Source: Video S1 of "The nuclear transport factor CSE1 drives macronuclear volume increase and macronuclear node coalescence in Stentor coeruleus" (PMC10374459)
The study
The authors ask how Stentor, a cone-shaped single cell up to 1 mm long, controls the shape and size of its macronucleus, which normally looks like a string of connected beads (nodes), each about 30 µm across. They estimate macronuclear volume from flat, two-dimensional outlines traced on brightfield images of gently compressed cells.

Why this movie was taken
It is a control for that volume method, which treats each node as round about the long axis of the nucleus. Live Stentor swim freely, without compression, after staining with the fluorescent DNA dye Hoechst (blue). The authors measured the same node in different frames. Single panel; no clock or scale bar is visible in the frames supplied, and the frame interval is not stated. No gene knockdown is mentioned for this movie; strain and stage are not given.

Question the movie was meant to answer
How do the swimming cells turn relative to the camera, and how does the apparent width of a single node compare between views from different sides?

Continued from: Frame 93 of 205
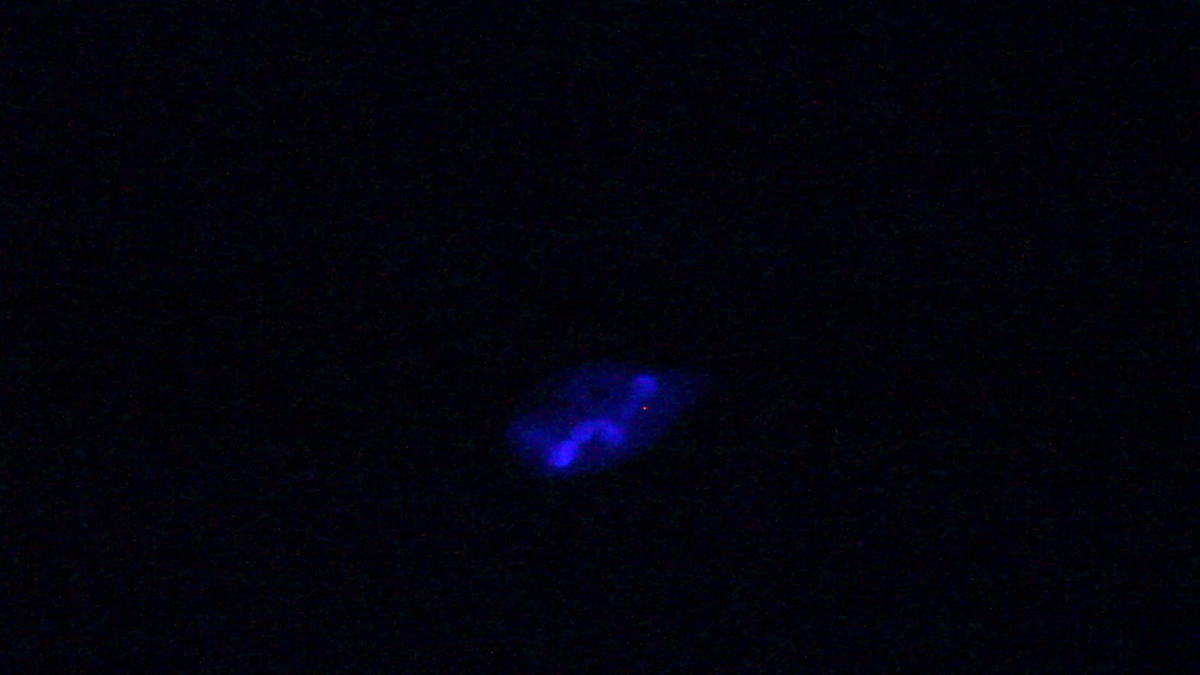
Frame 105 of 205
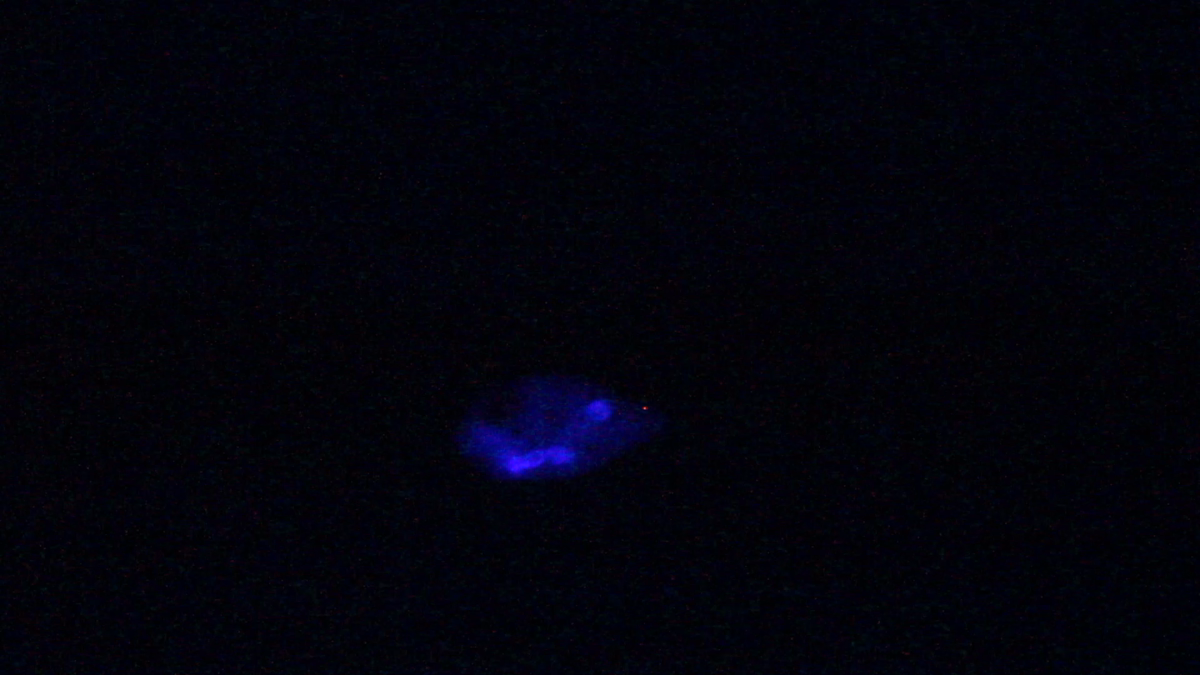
The cell's roll brings the arch of the macronucleus almost edge-on. Its crest drops steadily to the flank until the bright anterior node and the middle nodes form a short, nearly straight row beneath the cortex. Meanwhile the rear node stops at the opposite flank, having finished its drift toward it, and grows brighter. This fits a chain wrapped partly around a rolling cell, with the rear node turning from the far side to the near side; in such a short time, nuclear straightening is less likely.

A dark indentation gradually opens at the front on the flank away from the row. It may be the earlier notch returning, either as the contractile vacuole or as the oral pouch, but its identity remains uncertain.

The row is as thick as the arch was, so this side view shows no strong flattening, although overlapping nodes hide individual widths. The rear node, now more sharply outlined, stays round and similar in width as its link to the arch fades again. The cell advances about a quarter of its length while its axis swings back by about 13°, still consistent with helical swimming.

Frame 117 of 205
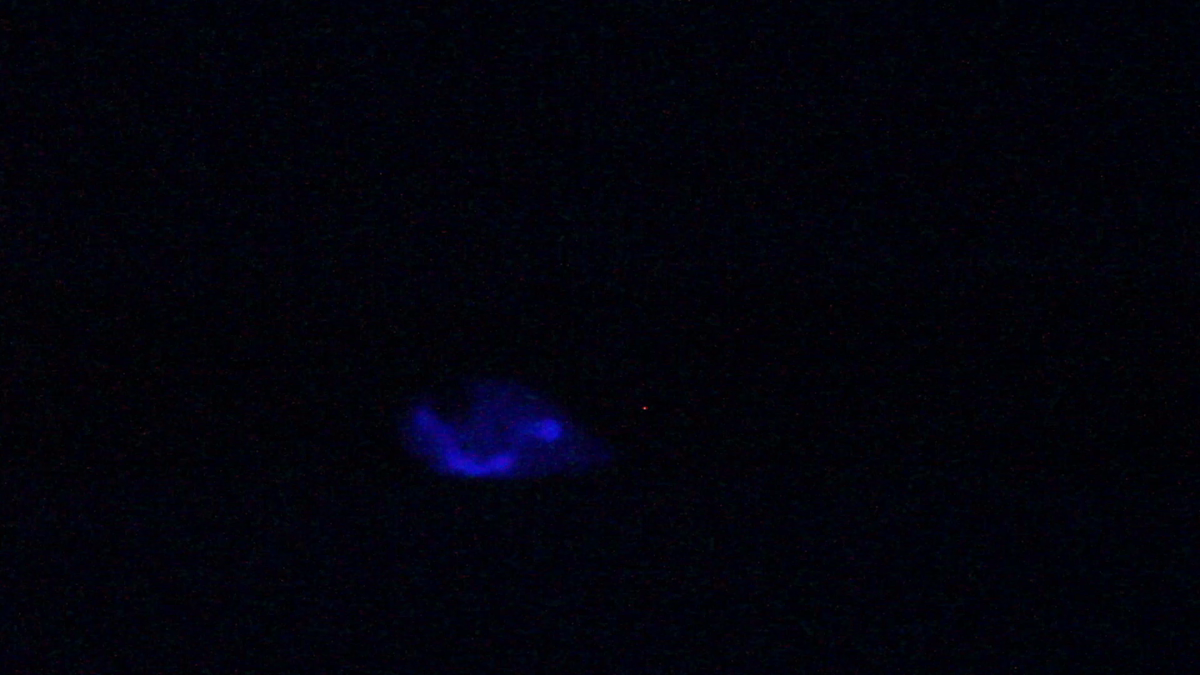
The cell's roll now brings the front end of the macronucleus, or what is probably that, back into view. The haze at the broad end gathers steadily into a distinct Hoechst-bright arm that runs from the row of nodes along the front edge to the dark indentation. This arm is probably the anterior extension that faded by frame 93, now seen from another side. Stained cytoplasm around the mouth could add to it, since no separate beads are resolved.

The row beneath the cortex dims by about a quarter and its nodes blend, while its thickness changes little. The rear node now moves inward from the opposite flank, partly because the tail swings across, and a short strand reappears on its forward side. Its round part stays similar in width, again compatible with a round cross-section.

The indentation becomes clearer and opens at the flank, so it is probably the earlier notch turning back into profile; vacuole or oral pouch remains undecided. The cell advances about a quarter of its length, and its swinging axis still fits helical swimming.

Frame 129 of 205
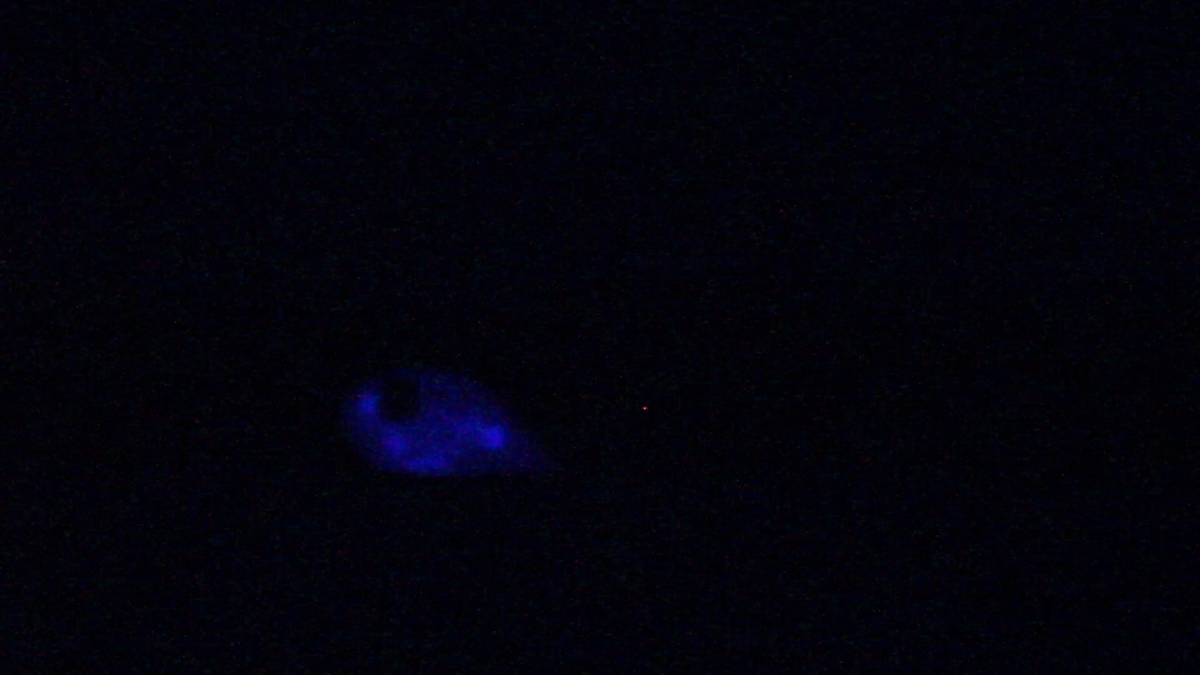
The cell's continued roll brings the dark notch onto the face turned toward us, where it becomes a round, unstained space enclosed by fluorescent cytoplasm. A closed, rounded space close to the front, much like the one in the first frame, favours the contractile vacuole over an oral pouch, although a pouch seen face-on is not excluded. Its return also makes emptying a less likely reason for its earlier disappearance and suggests that the cell may be nearing a full turn.

The row of macronuclear nodes beneath the opposite flank dims gradually, probably as it rolls away or out of focus. The front arm meanwhile separates into a compact Hoechst-bright spot beside the vacuole and a second, fainter one nearer the row, so it probably contains real nodes rather than just stained cytoplasm.

The rear node stays round and similar in width, again compatible with roundness within the blur. The cell advances about a quarter of its length, still teardrop-shaped.

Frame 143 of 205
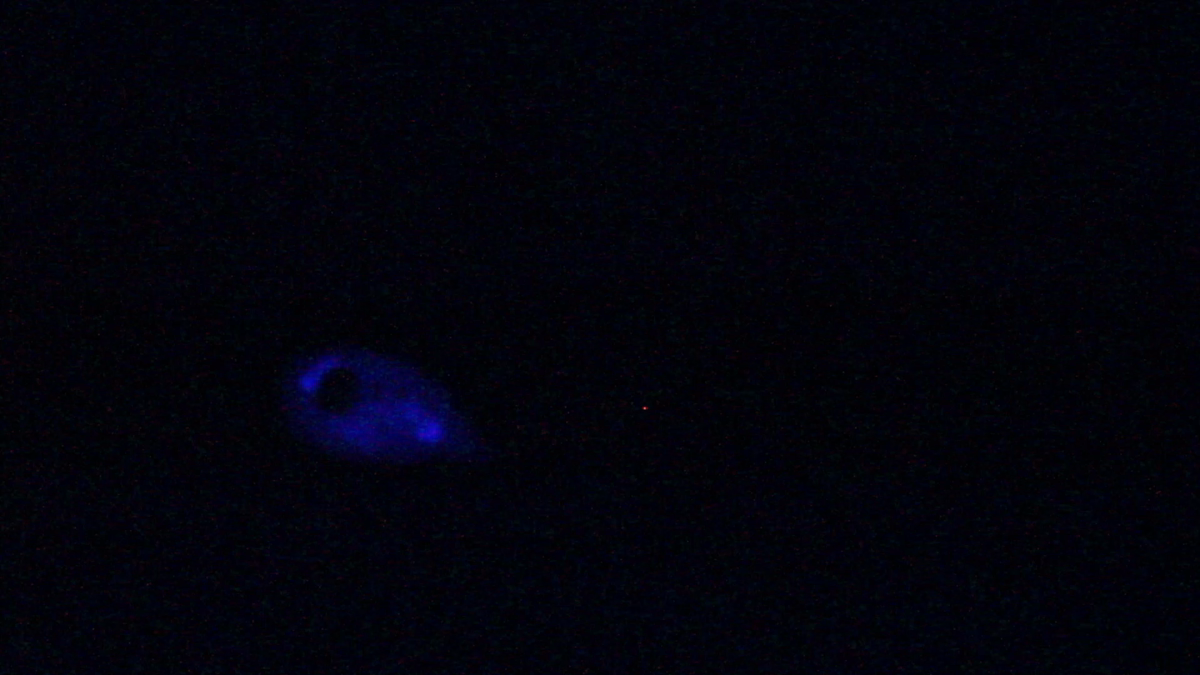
The cell's roll carries the middle of the macronucleus to the side turned away from us while more of its front end comes round. The row of nodes beneath the flank and the fainter front spot dissolve steadily into Hoechst haze, as expected if they are now viewed through the cell's thickness. The bright spot beside the presumed contractile vacuole meanwhile lengthens into a curved strand along the front edge. It is probably a stretch of the nuclear chain entering view, though without resolved beads, stained or autofluorescent material near the oral band could contribute.

The vacuole moves inward from the flank and stays round, similar in size and sharply dark, so there is no sign of emptying. With an elongated patch in front, a round space beside it and a node toward the tail, the view increasingly resembles the first frame, supporting a nearly complete turn.

The rear node keeps a similar width, but a strand merging with its forward side blurs that edge. The cell advances nearly a third of its length.

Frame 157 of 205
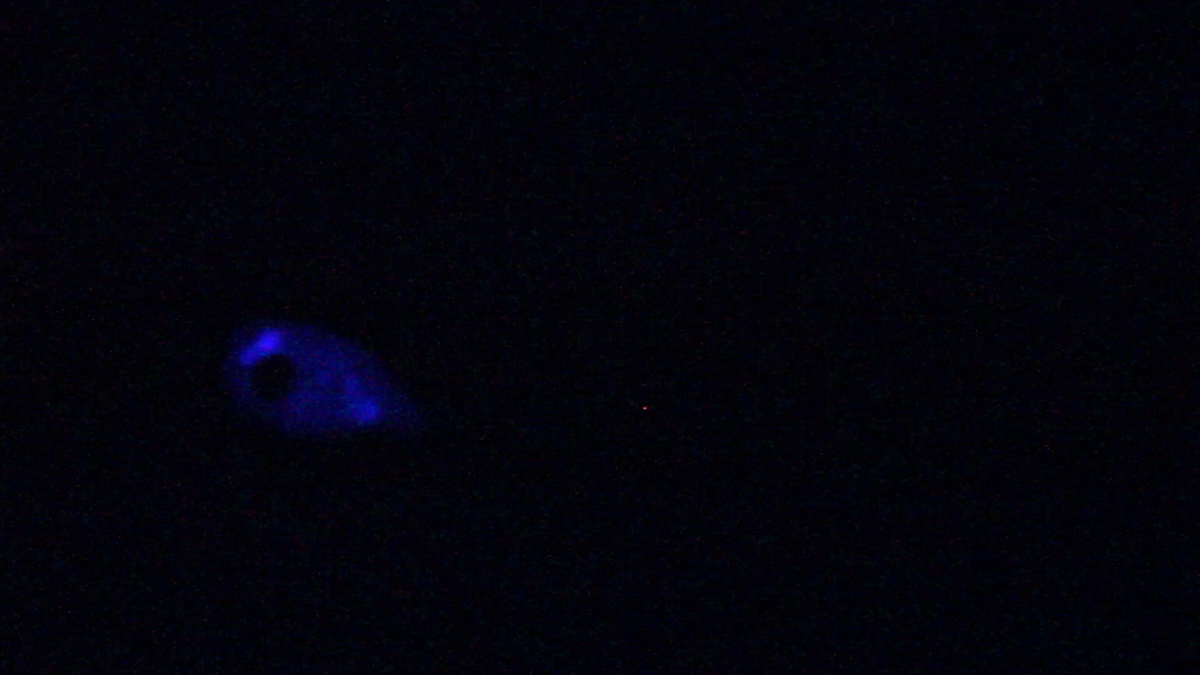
The cell's roll brings the front end of the macronucleus back onto the visible side, close to the view in the first frame. The curved strand beside the presumed contractile vacuole brightens and thickens steadily into a patch that briefly resolves as two adjoining beads before blending. Its strongest Hoechst signal shifts to the end nearer the flank. This looks like the anterior pair returning, so stained oral material now seems a less likely main source of the strand. A nearly complete turn is well supported.

The patch's greater width is not evidence of a flattened node, because a second node is probably coming into view and focus. The rear node dims and loses its compact edge as a faint strand extends forward from it, so it is a poor test of roundness here.

The vacuole moves further from the patch's flank, still round and similar in size, with no sign of emptying. The cell advances nearly a third of its length.

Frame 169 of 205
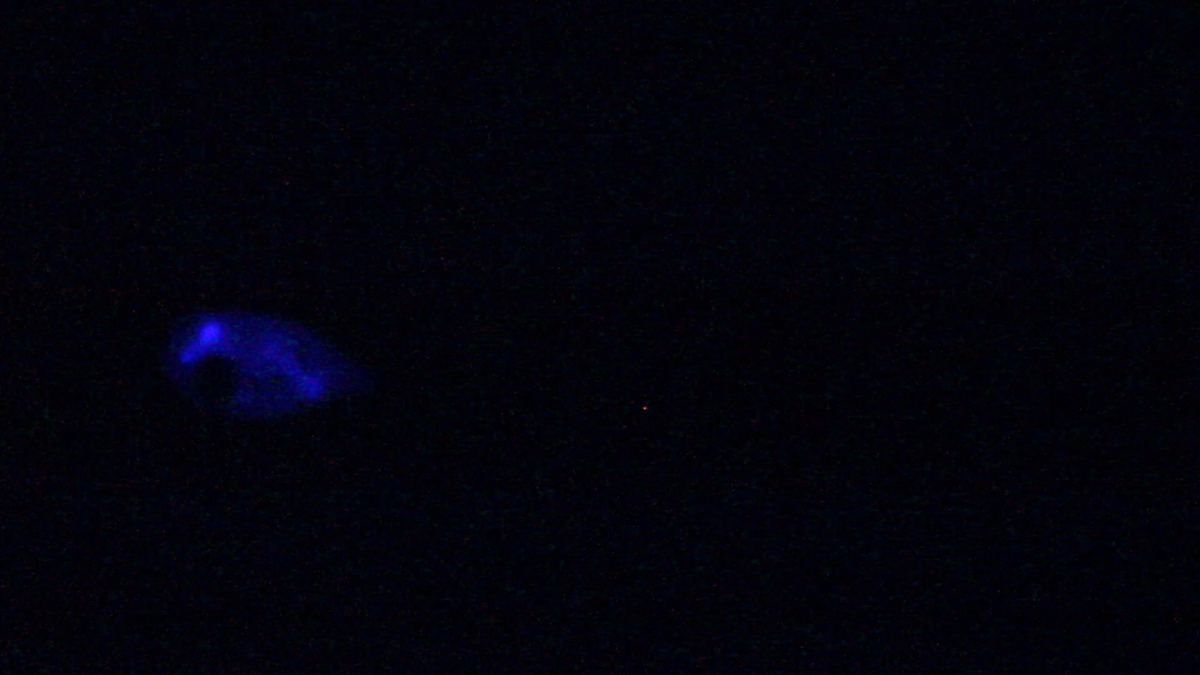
The cell has now probably completed one full turn about its long axis and started a second, because the macronucleus is passing through the same views in the same order as at the start. The anterior patch again separates into a bright, rounded node near the flank and a narrower extension, as at frame 13. A Hoechst-marked strand lengthens steadily forward from the rear node and begins to curve beside a small dim area, much like the hook at frame 25. This recurrence fits a stable nucleus carried by the rolling cell; remodelling would be unlikely to restore the same arrangement.

The presumed contractile vacuole moves toward the opposite flank and its outer edge softens, while its size changes little, so there is still no sign of emptying.

A repeated view shows whether node width can be measured consistently, but roundness must be judged from the different sides seen in between. The anterior patch stays similar in width here, though, as at frame 13, its bright end is probably several nodes in line. The cell advances a little over a quarter of its length.

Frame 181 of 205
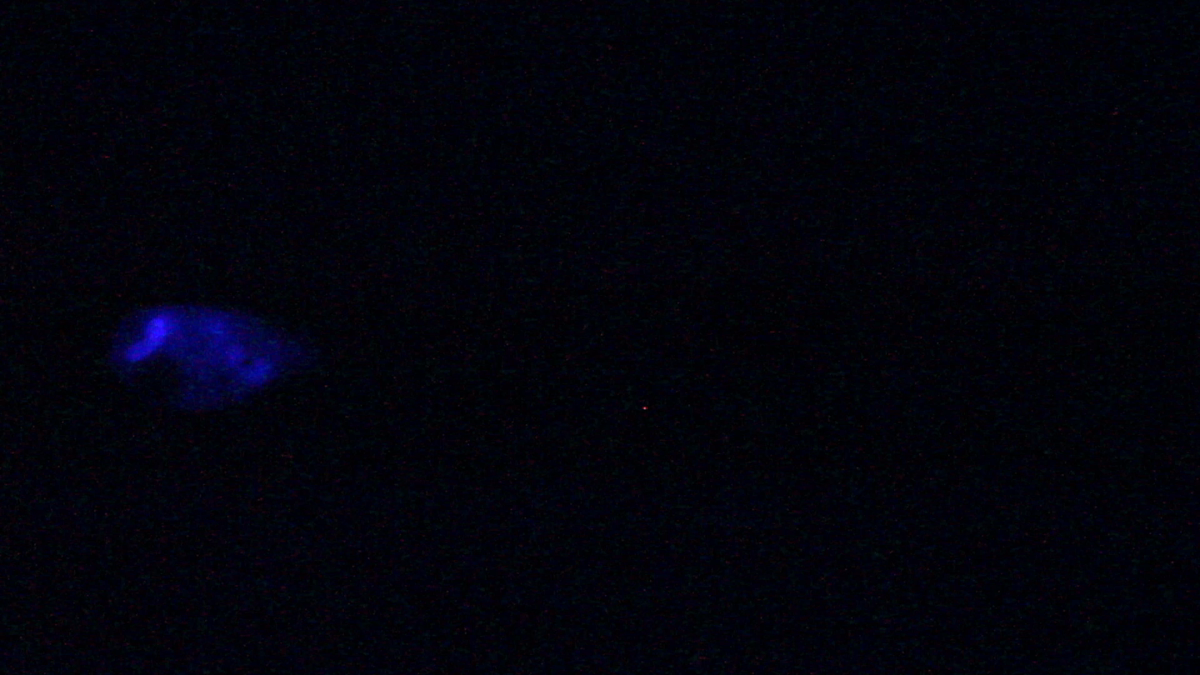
The cell's second turn is repeating the first at about the same rate. The presumed contractile vacuole moves from inside the outline to the flank and becomes a notch with a faint outer border, while the strand ahead of the rear node gradually resolves into a hook around a small dim area, both as at frame 25. The views of frames 1, 13 and 25 have now each returned after roughly 156 frames, which points to a steady roll, presumably driven by the body cilia.

Because the same dim area reappears inside the hook, it is probably a lasting gap in a bend of the chain, or a vacuole held beside it. The notch's repeated change also favours rotation over emptying as the reason it disappeared near frame 47.

The rounded anterior node dims a little and begins to lengthen along the arm, while the narrower extension keeps its brightness. The contrast between them falls because nodes that were lined up along our view are starting to separate, so the spot's nearly constant width says little about roundness, and this turn repeats a side already seen. The cell advances about a quarter of its length.

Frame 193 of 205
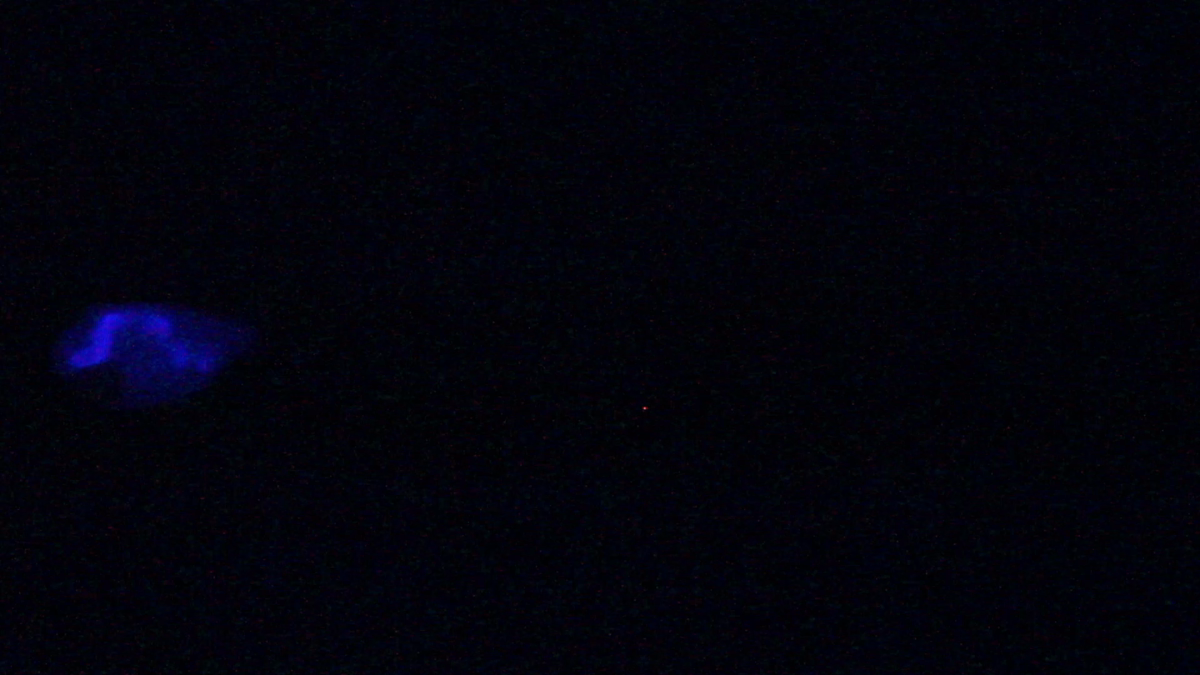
The cell's second turn again brings the middle of the macronucleus into view, rebuilding the arch much as at frame 37, about 156 frames earlier. The steady roll and a lasting nuclear arrangement therefore both hold up. Hoechst signal beneath the upper flank gathers gradually into a bright middle node, which becomes joined to the lengthening anterior arm by a fainter bridge. DNA cannot plausibly have been added and lost on this cycle, so the nodes are probably just turning into view and focus.

The posterior hook opens into two small beads leading toward the arch, and the one nearer the tail then dims. Its curve was thus probably partly a product of viewing angle. The front-flank notch becomes shallower, as it did on the first turn.

The anterior arm lengthens and bends more sharply while its thickness changes little, again compatible with round nodes, though this is a repeated side and the borders blend. The cell advances a little over a quarter of its length.

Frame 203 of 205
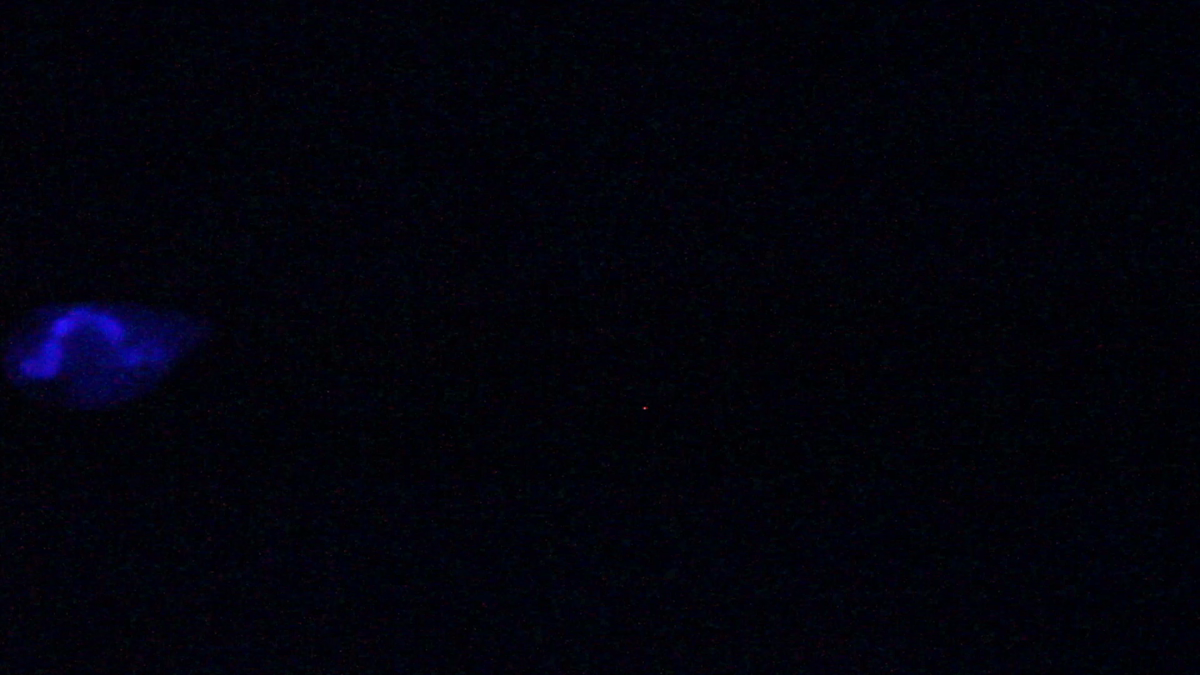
The cell's second turn again presents the macronucleus nearly face-on, matching the view at frame 47, 156 frames earlier. The middle nodes brighten and join into a continuous arch with shallow constrictions. Its rear arm extends down until only a short, faint link separates it from the forward of the two rear nodes, while the one nearer the tail dims into a blur as before. The same chain returning one turn later again argues for a stable nucleus carried by a rolling cell.

The front-flank notch fills out into a rounded outline at the same stage of the roll as before, making rotation the likelier cause and vacuole emptying less so.

The anterior arm keeps a similar thickness as its bend opens. Across the movie, the chain's typical thickness stays at about 8–9% of cell length. The tailmost node, followed from frame 65 to 143, half a turn, keeps a narrower dimension of about 9% of cell length, varying by only about 7% (SD) with no widening and narrowing in step with the roll. That supports treating nodes as roughly round, although blur, overlap and loss of focus leave modest flattening possible. The cell advances about a quarter of its length.

